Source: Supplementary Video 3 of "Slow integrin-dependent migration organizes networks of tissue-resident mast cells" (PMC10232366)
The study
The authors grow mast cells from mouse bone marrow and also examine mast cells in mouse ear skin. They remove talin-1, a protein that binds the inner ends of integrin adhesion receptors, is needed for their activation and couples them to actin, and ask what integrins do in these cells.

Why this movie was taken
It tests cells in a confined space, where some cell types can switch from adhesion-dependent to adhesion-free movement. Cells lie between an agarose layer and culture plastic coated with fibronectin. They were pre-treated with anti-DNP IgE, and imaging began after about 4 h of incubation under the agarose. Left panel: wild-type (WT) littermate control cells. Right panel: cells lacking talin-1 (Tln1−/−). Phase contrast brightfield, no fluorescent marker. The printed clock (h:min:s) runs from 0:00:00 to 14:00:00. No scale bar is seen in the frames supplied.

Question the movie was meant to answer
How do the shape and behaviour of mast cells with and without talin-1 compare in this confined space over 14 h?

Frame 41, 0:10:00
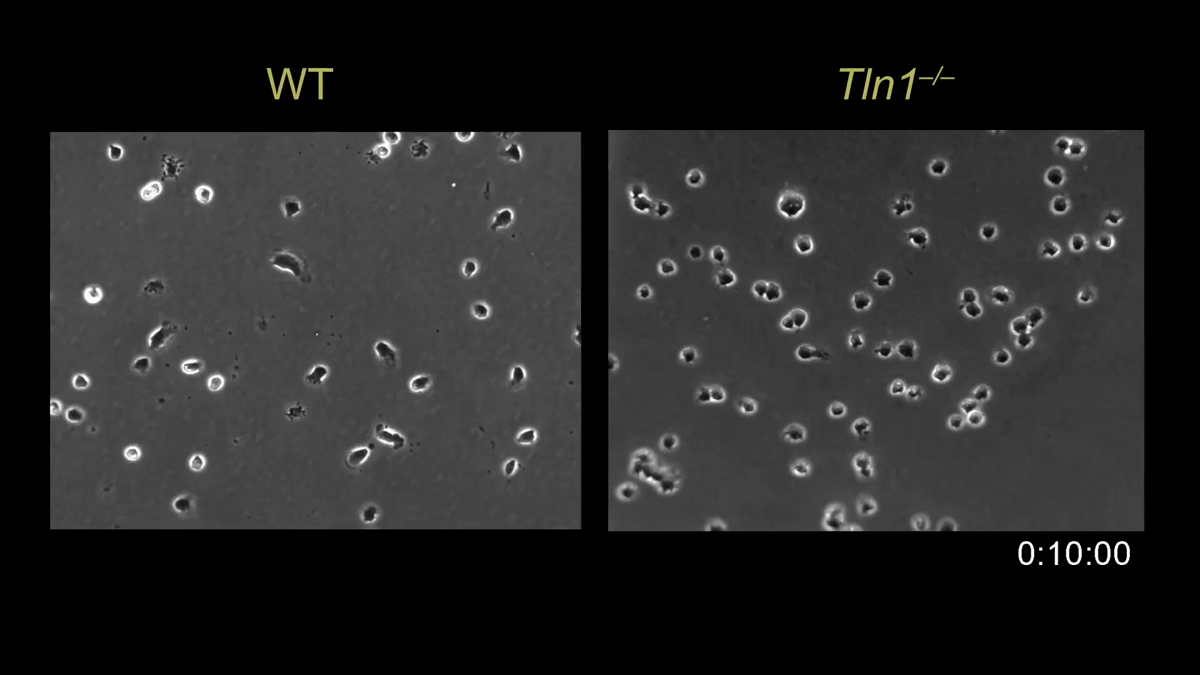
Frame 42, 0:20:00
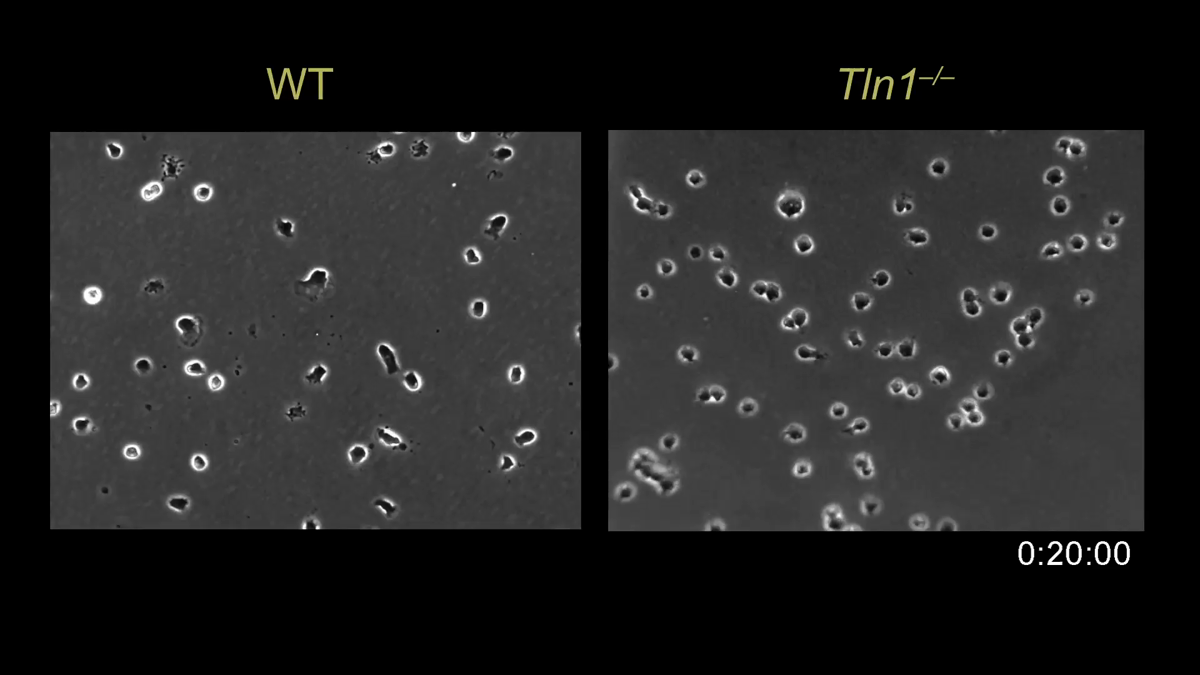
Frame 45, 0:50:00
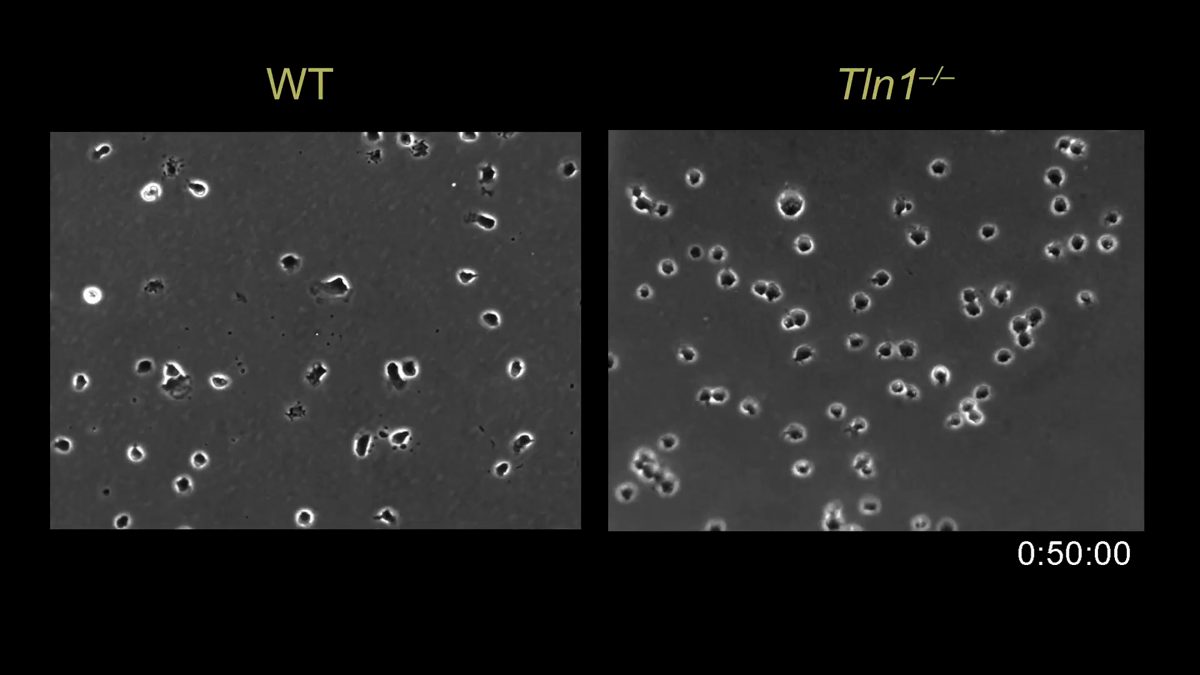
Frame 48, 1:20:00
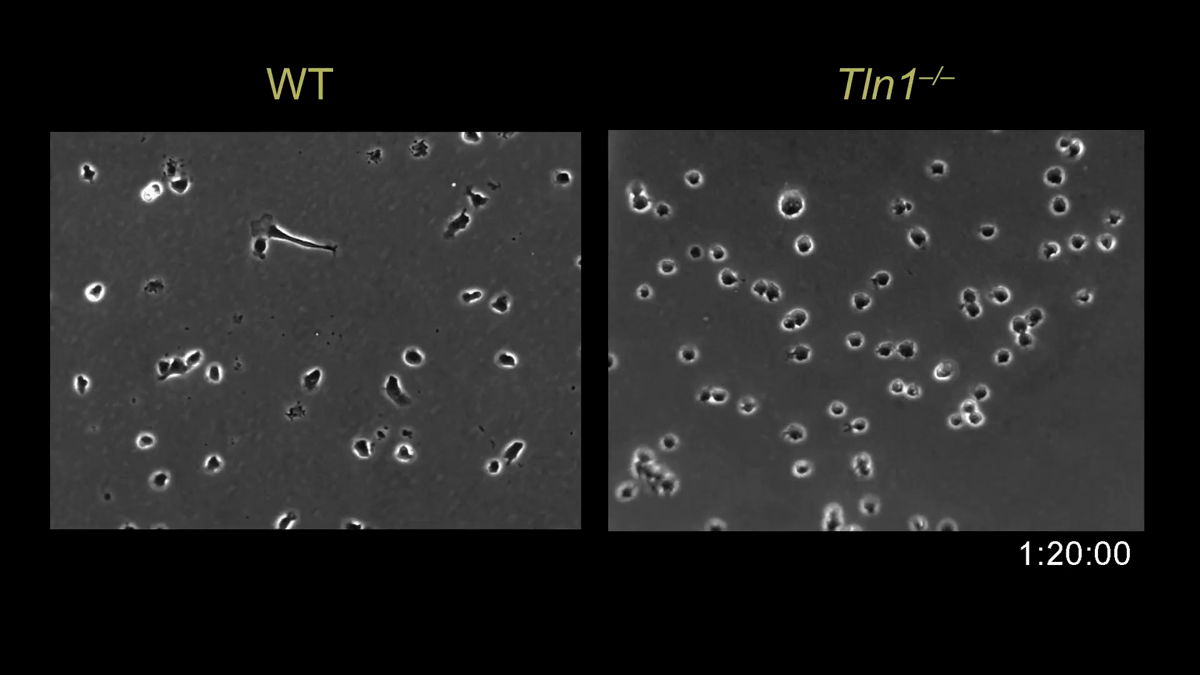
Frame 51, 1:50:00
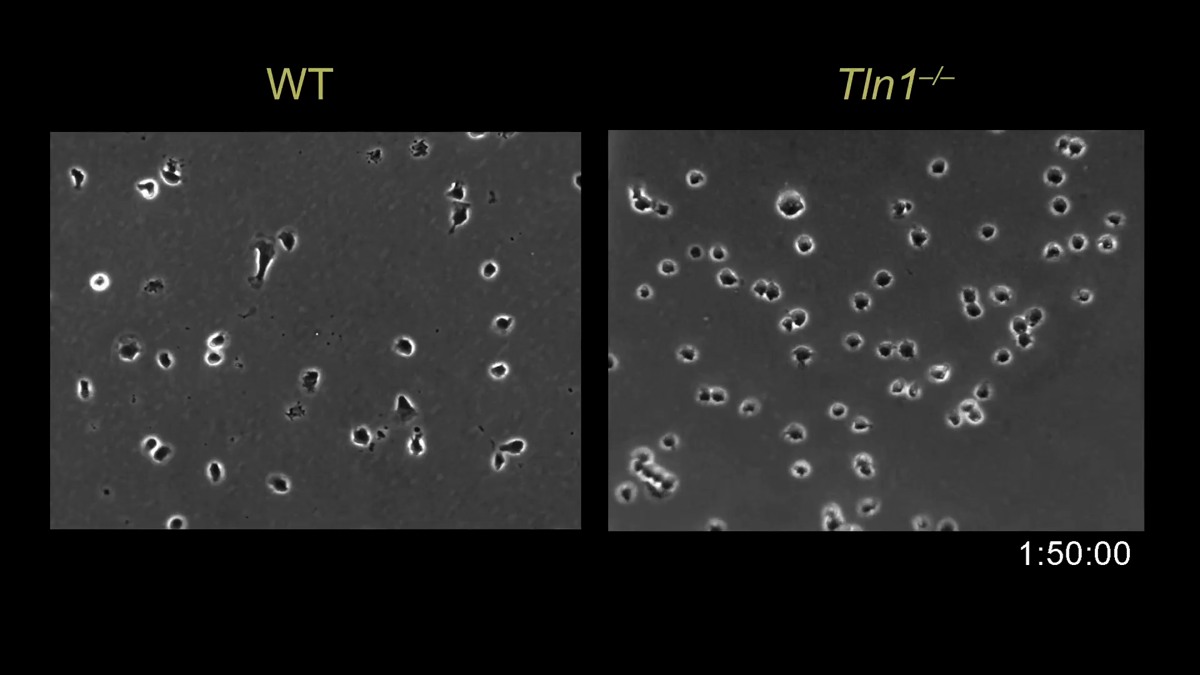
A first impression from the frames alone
A cell fragment much smaller than a cell keeps extending, gathering and re-extending for about eight hours. Seen: the piece is absent at 0:00 and present at 0:10 near the retracted end of a stretched cell. It becomes a thread at 3:30, shorter at 4:00, branched at 4:20, linear at 5:30 and still extended at 8:40, while specks beside it stay fixed. Established elsewhere: fragments without a nucleus, such as keratocyte pieces and neutrophil cytoplasts, can move. Inference: the wild-type cell tore off an anchored foot that kept its own actin, contractility and grip. Hours of shape cycling is long for shed material and would mean that the adhesion-contraction cycle needs neither nucleus nor cell body.

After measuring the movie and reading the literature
Two mast-cell scraps reshape for hours, then freeze
In one field of crawling mouse mast cells, two thin scraps much smaller than a cell keep stretching, branching and gathering for about 9 and 11 hours, and then each stops within ten minutes; whether they tore off cells, and whether they lack a nucleus, was not seen.

What decides the biology is missing here: no nuclear stain, no actin marker, no drug on a scrap, one image every 10 min at 10x. None of these tests can be run on the files. What can be shown is behaviour.

In one wild-type field, two objects much smaller than a cell keep changing shape for hours. The one flagged by the first reader is clear of cells at 0:10, about 15-20 pixels from the vacated foot of a strongly stretched cell. Foot and scrap each show a dark spot, which favours a tear, but the tear was not seen, and the scrap may already have been separate. For nine hours it stretches, branches and gathers, 7 to 27 pixels long, with a net shift of 22 pixels. Its normalised frame-to-frame change is 1.06, against 0.11 for two static debris objects and 0.15 for empty background.

The first reader missed the end and the second case. Between 9:00 and 9:10 the first scrap condenses to a dark speck, and its change drops to 0.14. A cell touches it then, though earlier contacts did no harm. The second scrap changes shape until 11:20, then becomes a beaded remnant with no visible contact. So 2 of 2 stop within one interval.

Some results go against a grander reading. The second scrap was present from the start and hardly travels (net 3 pixels), and its identity in frames 44-49 is by eye. After stopping it also fades, and late background readings are high (0.32). Of three stretched-cell retractions looked at, at most one left a scrap. No scrap was found among talin-1-deficient cells, but that is one crowded field of cells that barely stretch, with not every hit inspected. I make no talin claim. The other movies use different assays.

The best account is living mast-cell cytoplasm, probably without a nucleus. Whole cells here need actin and ROCK to move; that the scraps use the same engine is inference. A small whole cell or platelet remains possible.

Extended Data Fig. 3, which holds the under-agarose panels, was viewed and shows no fragment; keyword searches of text and supplement found none. The nearest opened paper reports motile neutrophil cytoplasts in lung capillaries. Microneedle-cut anucleate leukocyte pieces bleb instead. Movement without a nucleus is therefore known; what is left is a mast-cell example lasting 9-11 hours with a sharp end. A DNA and Lifeact movie at 30 s would decide.

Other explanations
1. F1 was already a separate scrap touching or hidden by the stretched cell at 0:00 (about 40%; concerns birth only, compatible with the main reading). For: F2 pre-exists, cells had 4 h under agarose before imaging, F1 is 15-20 px from the foot. F1 can move about 20 px in 10 min, so either order fits.
2. A small whole cell, platelet or other small blood-derived body (about 18%). Against: no halo, no nucleus-sized body. Not excluded by 10x phase contrast; unlikely in long-term mast-cell culture (established knowledge).
3. Passive matrix or membrane thread moved by cells or medium (about 10%). Against: F1 reshapes in frames 55-75 with no cell in contact, neighbouring specks stay put by eye, and activity ends abruptly.
4. Thin edge of a larger cell, or a microbe (together about 7%). Against: no cell body attached for hours; irregular branching and no multiplication in 14 h.
5. End of F1: killed or partly eaten by the touching cell, or ran down by itself. Contacts at frames 78-84 were survived; F2 stopped with no visible contact. Undecided.

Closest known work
NEAREST OPENED: PMC13419584 (passages). Neutrophil cytoplasts without detectable nuclear signal in inflamed lung capillaries are motile and more plastic than nucleated neutrophils; its introduction cites experimentally made neutrophil cytoplasts that stay motile. Same: active leukocyte cytoplasm without a nucleus, in confinement. Different: neutrophils, continuous cell bodies, PAD-linked nuclear remodelling, nuclear stain.
PMC4552846 (opened, passages): human leukocytes cut by microneedle; nucleate pieces migrate, anucleate pieces bleb. This partly goes against the finding: those anucleate pieces blebbed, and in Dictyostelium they did not migrate, whereas these scraps stretch and branch. Ten-minute frames cannot show blebbing.
PMC10431918 (opened, passages): neutrophil uropod detachment needs CD31; no free active fragment in the passages read.
Abstracts only: PMC5585239 (Kupffer cells tear fragments off iNKT cells), PMC12376581 and PMC11042361 (tumour cells shed nuclei-free fragments), PMC12341899 and PMC6841717 (enucleated amoebae move), PMC2645504 (model of cytofission).
From memory, untested: keratocyte fragments, neutrophil cytokineplasts, tumour cytoplasts in lung.
LEFT AS NEW: a mast-cell example, followed for 9-11 h, with an abrupt end. Two mast-cell searches found no such case, in open papers only.

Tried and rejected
Repeated frames, drift and compression as the cause. The first activity plot used mis-placed debris boxes and did not exclude passing cells; its values (including 2.71 for the specks) are discarded and the measure was redone. Automated search for more scraps: a check gave no output; checks returned many false hits (halos, panel edges, cell protrusions, noise). In WT, persistent isolated shape-changers are F1 and F2; other long-lived hits were taken by eye as fixed specks or places visited by cells. In KO more hits vary in size; the 10 inspected in a montage were background, noise or cell edges, except a fixed speck at x909,y271. Not every KO hit was inspected. The idea that stretched cells usually leave scraps: rejected, at most 1 of 3 retractions. The idea that both scraps crawl: rejected, F2 has net displacement 3 px. A talin link: dropped as untestable here.

